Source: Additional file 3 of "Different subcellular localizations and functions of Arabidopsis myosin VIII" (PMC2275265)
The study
The authors express fluorescent fusions of truncated myosin VIII proteins in stable transgenic Arabidopsis and transiently in Nicotiana benthamiana leaves. They use confocal microscopy to ask where these myosins are located and whether they are linked to endosomes, the endoplasmic reticulum, the plasma membrane and plasmodesmata.

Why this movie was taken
It is part of the basic description of one family member, ATM1, in the leaf system. It shows an abaxial (lower side) leaf epidermal cell of N. benthamiana, transformed by Agrobacterium infiltration, expressing RFP-ATM1(IQ-tail). This fusion keeps the neck (IQ) and tail of ATM1 but lacks the actin-binding motor head; the authors expected it to bind ATM1's cellular targets and act as a dominant negative. Single panel, one channel; the magenta signal is taken to be RFP-ATM1(IQ-tail). No drug treatment is mentioned. Images were taken every 1.3 s; the file has 48 frames, so about 1 min. No clock or scale bar is visible in the frames checked.

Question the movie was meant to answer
How is the RFP-ATM1(IQ-tail) signal distributed in the cell, and how does it behave over time?

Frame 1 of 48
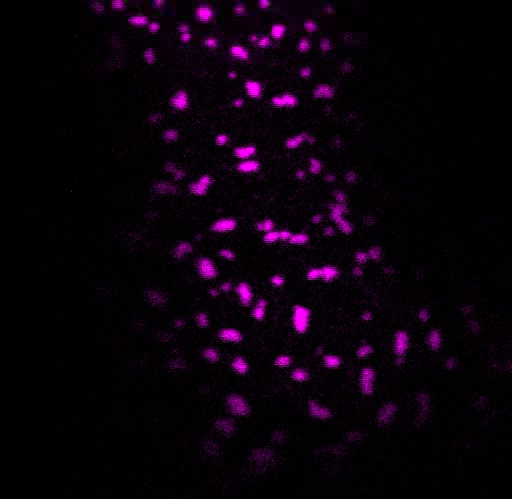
In a leaf epidermal cell, a large vacuole presses the cytoplasm into a thin cortical layer, where actin filaments, the endoplasmic reticulum and small organelles lie just beneath the plasma membrane. Class XI myosins are known to drive most of the fast organelle streaming along this actin. Class VIII myosins such as ATM1 have been linked instead to the plasma membrane, plasmodesmata and endosomes. A myosin's motor head grips actin, its IQ neck binds calmodulin-like light chains, and its tail recognises the target. RFP-ATM1(IQ-tail) keeps only the neck and tail, so it should mark where ATM1 docks without walking on actin itself, and may displace the native myosin.

Here the fusion is concentrated on dozens of separate bodies, with almost no signal between them, so little of it appears to be free in the cytosol. They range from small dots to elongated, paired or chained forms, which could be single compartments, clusters or membrane patches. Those toward the margins are dimmer and blurred, probably because the curved cortex leaves the focal plane. No continuous reticulum or cell outline is labelled at this contrast. Endosomes or fixed cortical sites would both fit; whether the bodies move, and how, should help separate them.

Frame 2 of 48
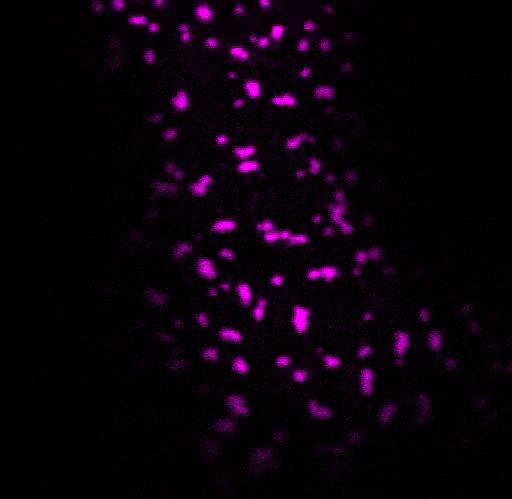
The labelled bodies hold their places over this 1.3 s step, so the compartments or patches that bind the ATM1 neck and tail are not being carried along by streaming at this moment. Pairs, chains and the branched cluster keep the same arrangement, with only slight changes in outline that are within the noise. In other leaf epidermal cells, organelles driven along actin by class XI myosins often travel a micrometre or more per second, which would probably shift a small body by about its own length here.

The stillness favours tethering at the cortex, perhaps to the plasma membrane or wall-associated sites. However, endosomes and other organelles also pause, and a headless tail could itself be stalling its cargo, so one interval cannot decide between them.

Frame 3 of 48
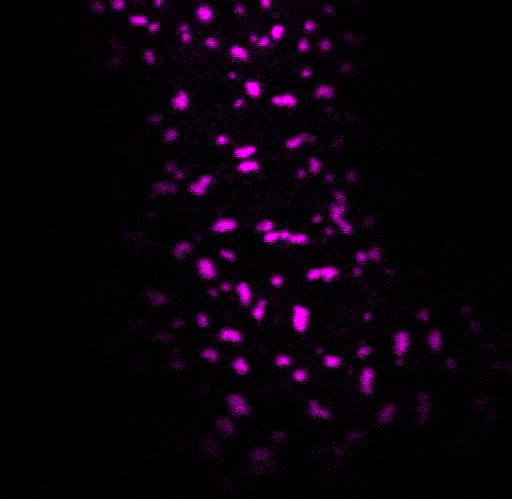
The bodies carrying the ATM1 neck and tail stay anchored for a second interval, now about 2.6 s in all. Single dots, pairs, the chain and the branched cluster keep their positions and spacing, and the small changes in outline are no larger than noise.

That the whole population is still adds something to the last note. Organelles moving on actin usually stop and start independently, so among dozens of pausing endosomes a few would probably be caught travelling, and none clearly is. Chance pauses therefore become a weaker explanation, while a shared restraint, such as attachment to the plasma membrane or wall-associated sites, becomes more likely. Endosomes held in place by the headless tail would look the same. Without a marker for streaming, we also cannot tell whether the surrounding cytoplasm is moving past these bodies or is itself quiet.

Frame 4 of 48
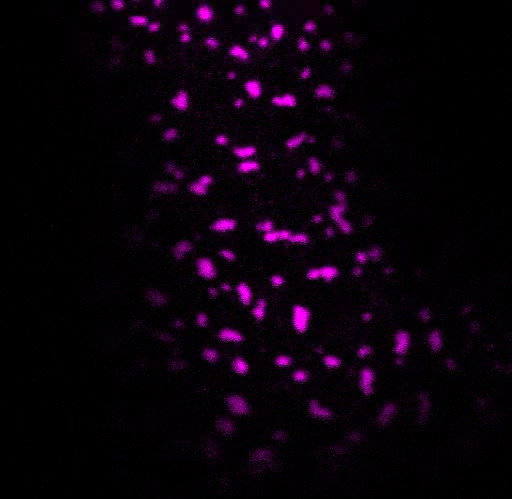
The sites that bind the ATM1 neck and tail remain fixed through a third interval, about 3.9 s in all. No body has clearly travelled, appeared, vanished, joined another or split off. The slight sharpening of lobes in some paired bodies is no larger than the flicker between earlier frames, so I would not read it as fission or remodelling.

The steady spacing within the chain and pairs suggests that their members are held individually or bound to one another, rather than being endosomes that have met briefly in passing. This fits anchorage at the cortex, as before, but still does not separate plasma-membrane sites from endosomes immobilised by the headless tail. Fixed positions also say nothing about molecular turnover: fusion molecules could be binding and leaving each site while its brightness stays constant, which only photobleaching recovery would reveal.

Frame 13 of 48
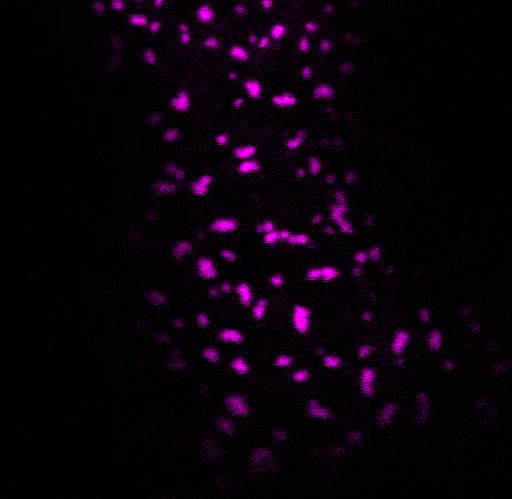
The sites that hold the ATM1 neck and tail are still anchored about 15.6 s into the movie. The pairs, the chain and the branched cluster keep their places, and brightness is broadly unchanged. Streaming at around a micrometre per second would have carried a body many times its own length by now, so brief pauses no longer explain the stillness of the main population.

Within that fixed pattern, one small unit comes loose. A faint dot that sat at the tapered end of an elongated body has separated by about 13 s, and it then steps outward to a little more than its own width away by 15.6 s. It could be a small endosome leaving a docking site, or the tip of a membrane tubule or patch pulling away. Its first steps are short, and it holds little of the fusion. Elsewhere, one elongated body toward the cell's flank seems to tilt in place, and the small dots beside the chain are more clearly separated. Such movements would fit flexible tethering or slight focus changes.

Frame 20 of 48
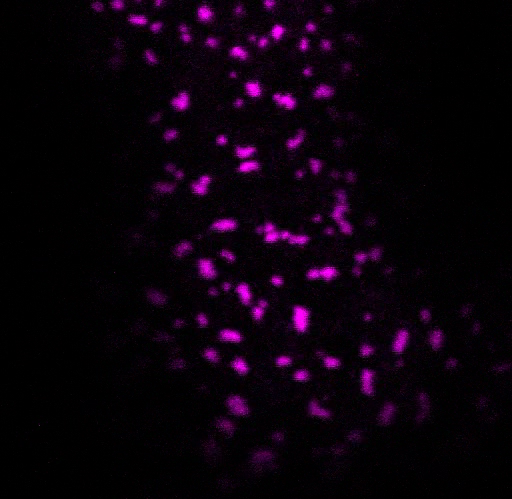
The bodies carrying the ATM1 neck and tail remain anchored at about 24.7 s, while small units shift around them. The dot that had left the tapered body turns back and appears to rejoin its tip by about 21 s, after going roughly one and a half dot widths away, as a confined or tethered unit would. A faint dot then shows between that body and its multi-lobed neighbour for only two frames, at about 22–23 s, hardly moves, and is gone. It may be a mobile carrier that paused briefly, or something that dipped into focus. The multi-lobed body itself has tilted, with one end lobe displaced. Close neighbours hold their form, so drift or a shared focus change is unlikely.

A plasmodesma fixed in the wall should not swivel, so this body is probably a deformable cluster on the plasma membrane or a set of docked endosomes. In later work in the same leaf system, the ATM1 neck and tail formed clusters just beneath the plasma membrane that barely shifted sideways (PMC8750215). In a companion recording from this study, ARA7-labelled endosomes keep moving while ATM1 bodies stay. Plasma-membrane clusters are therefore the likeliest identity of the still majority.

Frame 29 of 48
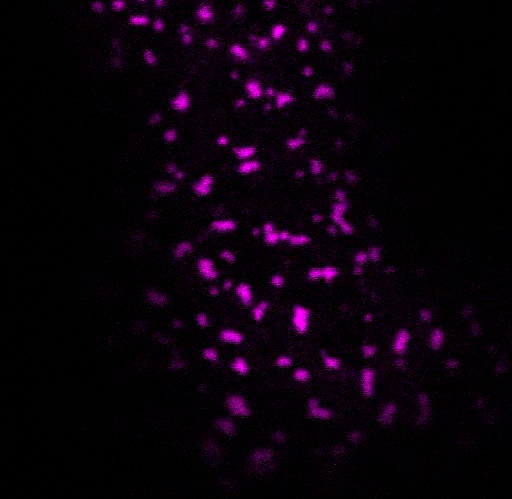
The multi-lobed body, whose end lobe had shifted earlier, comes apart abruptly. Between 24.7 and 27.3 s a lobe bulges toward the large neighbour and then separates as two small dots, the brighter close to that neighbour and a fainter one beside it. The remaining body dims as they appear, while the combined signal changes by only about 5%, so both dots most likely came from it. A cluster could be releasing two of its units, or one compartment could be dividing. The brighter dot then stays put, and from about 34 s the fainter one lies roughly half its width farther off. Neither joins streaming, so both still seem to be tethered.

Elsewhere, the tapered body has a more distinct small end lobe, the end dot of the chain stands farther off, and a formerly two-part body looks more continuous. Clusters of small units on the plasma membrane, or small endosomes docked there, would explain these changes better than rigid plasmodesmal sites, at least for these few bodies. Most others still hold their places, so the fusion remains mainly on anchored structures, whose identity needs a second marker.

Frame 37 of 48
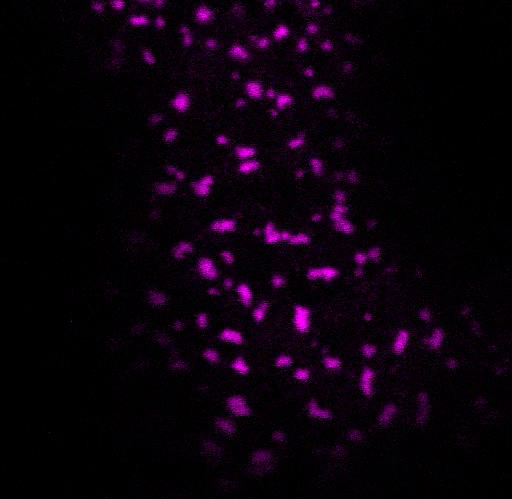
The small satellites around the anchored bodies keep exchanging places at about 47 s, while the large bodies that carry most of the ATM1 neck and tail stay put. Near the multi-lobed body that came apart, the brighter dot remains between the neighbours. The fainter one moves outward by about its own width, steps part of the way back at about 43 s, then goes out again. This back-and-forth supports a short tether or local confinement, not streaming.

Elsewhere, the dot beside the branched cluster closes the gap over several frames and is no longer separate, so it has probably docked. A body loses its thin projection and rounds up, leaving faint specks nearby. An elongated body toward the flank gains a side lobe late in the interval, after a dot beneath its neighbour has faded. I cannot trace one to the other, and either could have changed depth.

Small endosomes attaching to and leaving immobile clusters would explain this two-way traffic. Small plasma-membrane clusters merging and separating, or tubules extending and retracting, would too. Fixed plasmodesmal sites alone would not.

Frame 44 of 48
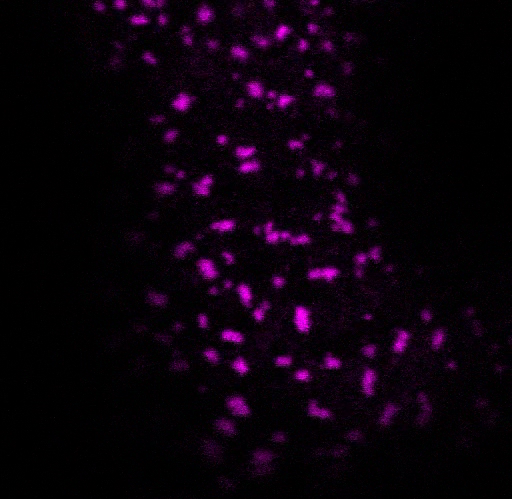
The small units around the anchored compartments keep regrouping at about 56 s, while most bodies holding the ATM1 neck and tail stay in place. The tapered body again loses its projection as a dot becomes distinct beside it. A dot had stood out there at about 35–39 s and then looked continuous with the body again, so this is a reversible change and not a clear pinching off: a small unit may detach and redock, or a thin link may fade in and out of focus. The upper arm of the branched cluster narrows into a bead, although it still touches its neighbour.

Beside the body that came apart earlier, the fainter dot moves about its own width toward its companion within one frame interval, then holds for the next two frames. That short step followed by a hold suggests release and recapture at a nearby tether, though a brief pull along the cytoskeleton is possible. Nearer the flank, the side lobe noted last time has gone, so it was transient or left the focal plane.

Local regrouping of small clusters at the plasma membrane, some perhaps with endosomes docked, is the best guess, and plasmodesmata could account only for the still majority.

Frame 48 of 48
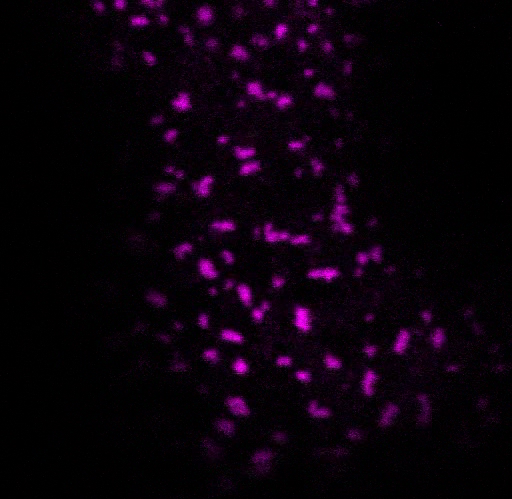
By about 61 s the anchored bodies still carry most of the ATM1 neck and tail, while small units around them continue to regroup. Beside the body that came apart earlier, the fainter dot edges toward the large neighbour over two frames and by about 58–60 s is lost in a short extension of that neighbour, which then nearly bridges the gap to the brighter dot. Docking is therefore the simplest reading, although the neighbour may also have reached out to meet it. Nearer the flank, a faint patch appears beneath an elongated body for a few seconds, moves off and is lost, which could be local movement or a change in depth.

Over the minute the brightest bodies have dimmed by about a quarter, while the faint signal between them has risen slightly, mostly toward the flank. Bleaching alone would not raise it, so a small focus shift or some release into the cytoplasm may contribute. No body was clearly carried across the cell. Clusters held at the plasma membrane, with small units or endosomes loosely attached, remain the best guess. Whether the headless tail causes the anchorage cannot be told without cells lacking the fusion, whose endosomes carry another marker.

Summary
RFP-ATM1(IQ-tail) keeps the light-chain-binding neck and the tail but lacks the motor head, so it reports where ATM1 can dock, not how ATM1 moves on actin. In this leaf epidermal cell it concentrates on dozens of separate bodies in the thin cell periphery, with little signal between them. Most bodies hold their places for the full 61 s, which points to tethering, since brief pauses would have ended.

Small units rearrange locally within this fixed pattern. A faint dot leaves the tip of a tapered body at about 13 s, goes about one and a half dot widths away and appears to rejoin it by 21 s. A multi-lobed body tilts by 24.7 s and then, between 24.7 and 27.3 s, releases two dots. The brighter stays nearly fixed to the end. The fainter moves a short way off from about 34 s, swings back and forth, steps back at about 53 s and seems to dock on the large neighbour by about 60 s. Elsewhere, projections and side lobes come and go. Clusters of ATM1 tail held at the plasma membrane, some perhaps with small endosomes docked, are my best guess; tubules extending from larger compartments also fit the local changes. No body was clearly carried across the cell.

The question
The movie answers clearly how the signal is distributed and how it behaves over a minute. The fusion is punctate, on bodies from small dots to elongated or clustered forms, with no visible reticulum or continuous cell outline (frames 1 and 3). The population is largely stationary: the same pairs, chain and branched cluster are recognisable in frames 1, 20, 37 and 48, and a typical body stays within about a quarter of a small dot's width of its starting place. A minority pivot, separate or regroup over short distances (frames 11–17, 20–22, 37 and 48). The brightest bodies dim by about a quarter, through bleaching, a small focus shift or slow loss.

It only partly answers what ATM1 binds, since this movie has no second marker. Related evidence favours the plasma membrane: in a companion recording ARA7 endosomes move past stationary ATM1 bodies, and later work in the same leaf system found the same fragment in laterally stable clusters just beneath the membrane (PMC8750215). Endosomes may still attach, because the authors report in another companion recording that ARA6 organelles carrying ATM1 are motionless. Whether the headless tail causes that stillness cannot be shown here.

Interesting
1. The multi-lobed body released two dots within one or two frames, and the brighter then held for over 30 s. This could be release and recapture between cortical tethers. I am confident of the quick split but not of the mechanism. Cortical microtubules, which are known to collide with clusters of this fragment (PMC8750215), could push it apart, and actin could pull it. Faster imaging with each marker, with and without latrunculin B or oryzalin, would test this.

2. Two satellites left a body and came back or docked nearby, which suggests confinement by a short tether, a membrane tubule or fences in the plasma membrane. My confidence is moderate, because movement in depth could contribute. Fast z-stacks with endosome and membrane markers could separate these, and photobleaching one lobe would show whether the two are continuous.

3. The low diffuse signal means either strong docking or self-assembly of overexpressed tails into clusters, since myosin VIII contains a coiled-coil domain. This is speculative. Lower expression, recovery after photobleaching, coiled-coil mutants and comparison with full-length ATM1 would help decide.

